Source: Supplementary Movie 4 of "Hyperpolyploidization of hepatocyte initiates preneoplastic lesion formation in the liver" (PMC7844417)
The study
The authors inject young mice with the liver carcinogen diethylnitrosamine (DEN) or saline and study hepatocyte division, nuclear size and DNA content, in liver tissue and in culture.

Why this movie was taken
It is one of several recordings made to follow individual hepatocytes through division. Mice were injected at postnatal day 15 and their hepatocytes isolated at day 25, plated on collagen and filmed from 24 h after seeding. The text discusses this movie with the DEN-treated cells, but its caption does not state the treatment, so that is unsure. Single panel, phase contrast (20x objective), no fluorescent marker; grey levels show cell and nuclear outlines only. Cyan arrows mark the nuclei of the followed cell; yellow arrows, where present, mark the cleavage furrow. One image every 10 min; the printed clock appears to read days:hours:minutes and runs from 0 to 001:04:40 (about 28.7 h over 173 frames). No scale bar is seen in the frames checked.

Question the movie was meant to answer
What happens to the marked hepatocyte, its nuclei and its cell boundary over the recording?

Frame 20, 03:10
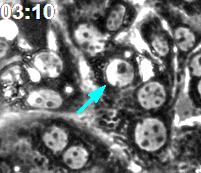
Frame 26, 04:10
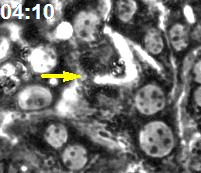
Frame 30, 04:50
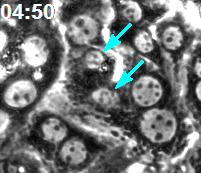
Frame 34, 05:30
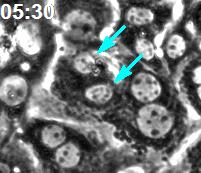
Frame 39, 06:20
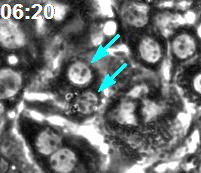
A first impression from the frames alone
One hepatocyte probably fails cytokinesis twice in a row, each time after its furrow has nearly crossed the cell. Seen: one nucleus becomes two by 04:50 after a deep cleft is lost. Both nuclei then break down together (15:00), share one plate (15:20), re-form as two, and a second deep furrow backs away from 16:50 to 18:20. Known: the weaning-type failure in rodent liver is described as lacking a contractile ring (PMC3485502). Inference: here the ring works but the late step fails (midzone anchoring, bridge, abscission), and the defect may be heritable within the cell, so nuclear ploidy could rise in about a day. Shared entry onto one plate supports the first failure strongly. The second has no such test.

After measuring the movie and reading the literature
One liver cell seems to fail splitting twice
In one filmed mouse liver cell a division nearly pinches through and then fails, and about 11 hours later a second pinch also backs away and probably fails, which is exactly what the authors made this movie to show.

One limit comes first. The test for a missing border after the second division cannot settle it. The gap between the two nuclei has a median ridge of 22 grey levels over 13 frames, and an undoubted neighbour border scores 32 over 14, with overlapping ranges; at f109-110 the gap scores higher than that border. The bright material there is a broad granular patch, not a line reaching the lower edge, but a thin partition could hide.

What is seen in this one cell is otherwise as the first reader wrote. At 03:30 its single nucleus breaks down. A bright cleft crosses most of the cell at 04:10-04:30 and is gone by 04:50. Here the border test works: furrow frames score 104-213, and 8 of 8 later frames score 29 or less. At 15:00 both nuclei break down together, share one plate and separate cleanly. Two separate cells could not do that, so the first failure is secure, about 97%.

In the second division a furrow comes within about 11 px of the next edge below at 16:40 and stands about 34 px away at 17:30. The upper neighbour enters mitosis only after retreat begins. The nuclei then move as a pair for over ten hours. I put this failure at about 75%.

The cause is untested. Midbody and contractile ring are not visible here, so strict abscission failure is a label inferred from furrow depth. Ploidy is untested too: final nuclei (650-746 px2) are only about 1.2-fold larger than the nuclei just before the second mitosis (573-645).

In the other movies a single failure appears in 2 of 4 (one mainly by caption), and a double failure in 0 of 4. Of the two cells followed through a second division after failing once, one seems to fail again and one completes, which gives no support for a heritable defect. Independent failures at about 11% each would give about one double in a hundred (inference from Fig. 1i).

The source paper states the finding outright: two successive cycles with abscission failure, citing this movie, with "twice abscission failure" in the caption. Figs 1i and 5e plot single-round rates; Supplementary Fig. 5 shows fixed midbodies. A reviewer doubted the second failure in an earlier version and another cell was supplied. The nearest other paper opened, PMC5740157, reported the same failure type in mouse hepatocytes. Nothing observed here remains new.

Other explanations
1. Second division completed with a tilted or thin partition: about 20-25%. For: gap ridge height overlaps that of a real border (22 versus 32) and exceeds it at f109-110; the upper neighbour overlies the zone. Against: seen furrow retreat, no line across the lower gap, paired movement.
2. Upper neighbour's mitotic rounding pushed or hid the furrow: under 10% as sole cause; its nuclei break down at f106-107, after retreat starts.
3. First division complete, then fusion: 2-3%. The cleft vanishes within about 20 min, before nuclei are fully re-formed.
4. Chromatin caught in the furrow: not excluded for either division; no DNA marker, no bridge visible.
5. Independent failures at the base rate instead of a persistent defect: favoured. Fig. 1i shows about 11% abscission failure per DEN division, so about 1% twice in a row, findable when choosing among hundreds of divisions (inference).

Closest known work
PMC7844417 (source, opened, passages): same cell, same movie, same reading. Nothing seen here is left as new; only the comparison of first- and second-time failure rates is missing there.
PMC5740157 (opened, passages): nearest other paper. Mouse hepatocyte time-lapse, abscission failure after furrowing, 5.30% of 526 WT and 17.5% of 717 Per-null. Same failure type; the passages read describe single rounds.
PMC11090133 (opened, passages): human hepatocyte organoids with membrane and tubulin markers; late furrow regression with midbody anchoring defects; binucleated cells re-enter M phase. No repeated failure in the passages read.
PMC3485502 (opened, passages): rat weaning, ring never forms; binucleated cells divide again. Supports the reader's contrast.
PMC5125678 (abstract only): TGFbeta-induced cytokinesis failure in hepatocytes.

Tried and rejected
Ridge height as proof that no border exists after the second division: ran, did not discriminate from a real border. Automatic furrow-tip tracking: jumped to nuclei and neighbours; only f101 and f106 kept. Polar nuclear contours: failed on f1, f5, and one nucleus at f112 and f118; f124-142 unreliable; discarded. Movie 3 furrow: saturated display hides it even at half gain. Neighbouring binucleate cells dividing at about 06:00 and 17:30: borders too unclear to score. Literature searches for repeated failure in one lineage: no closer match.

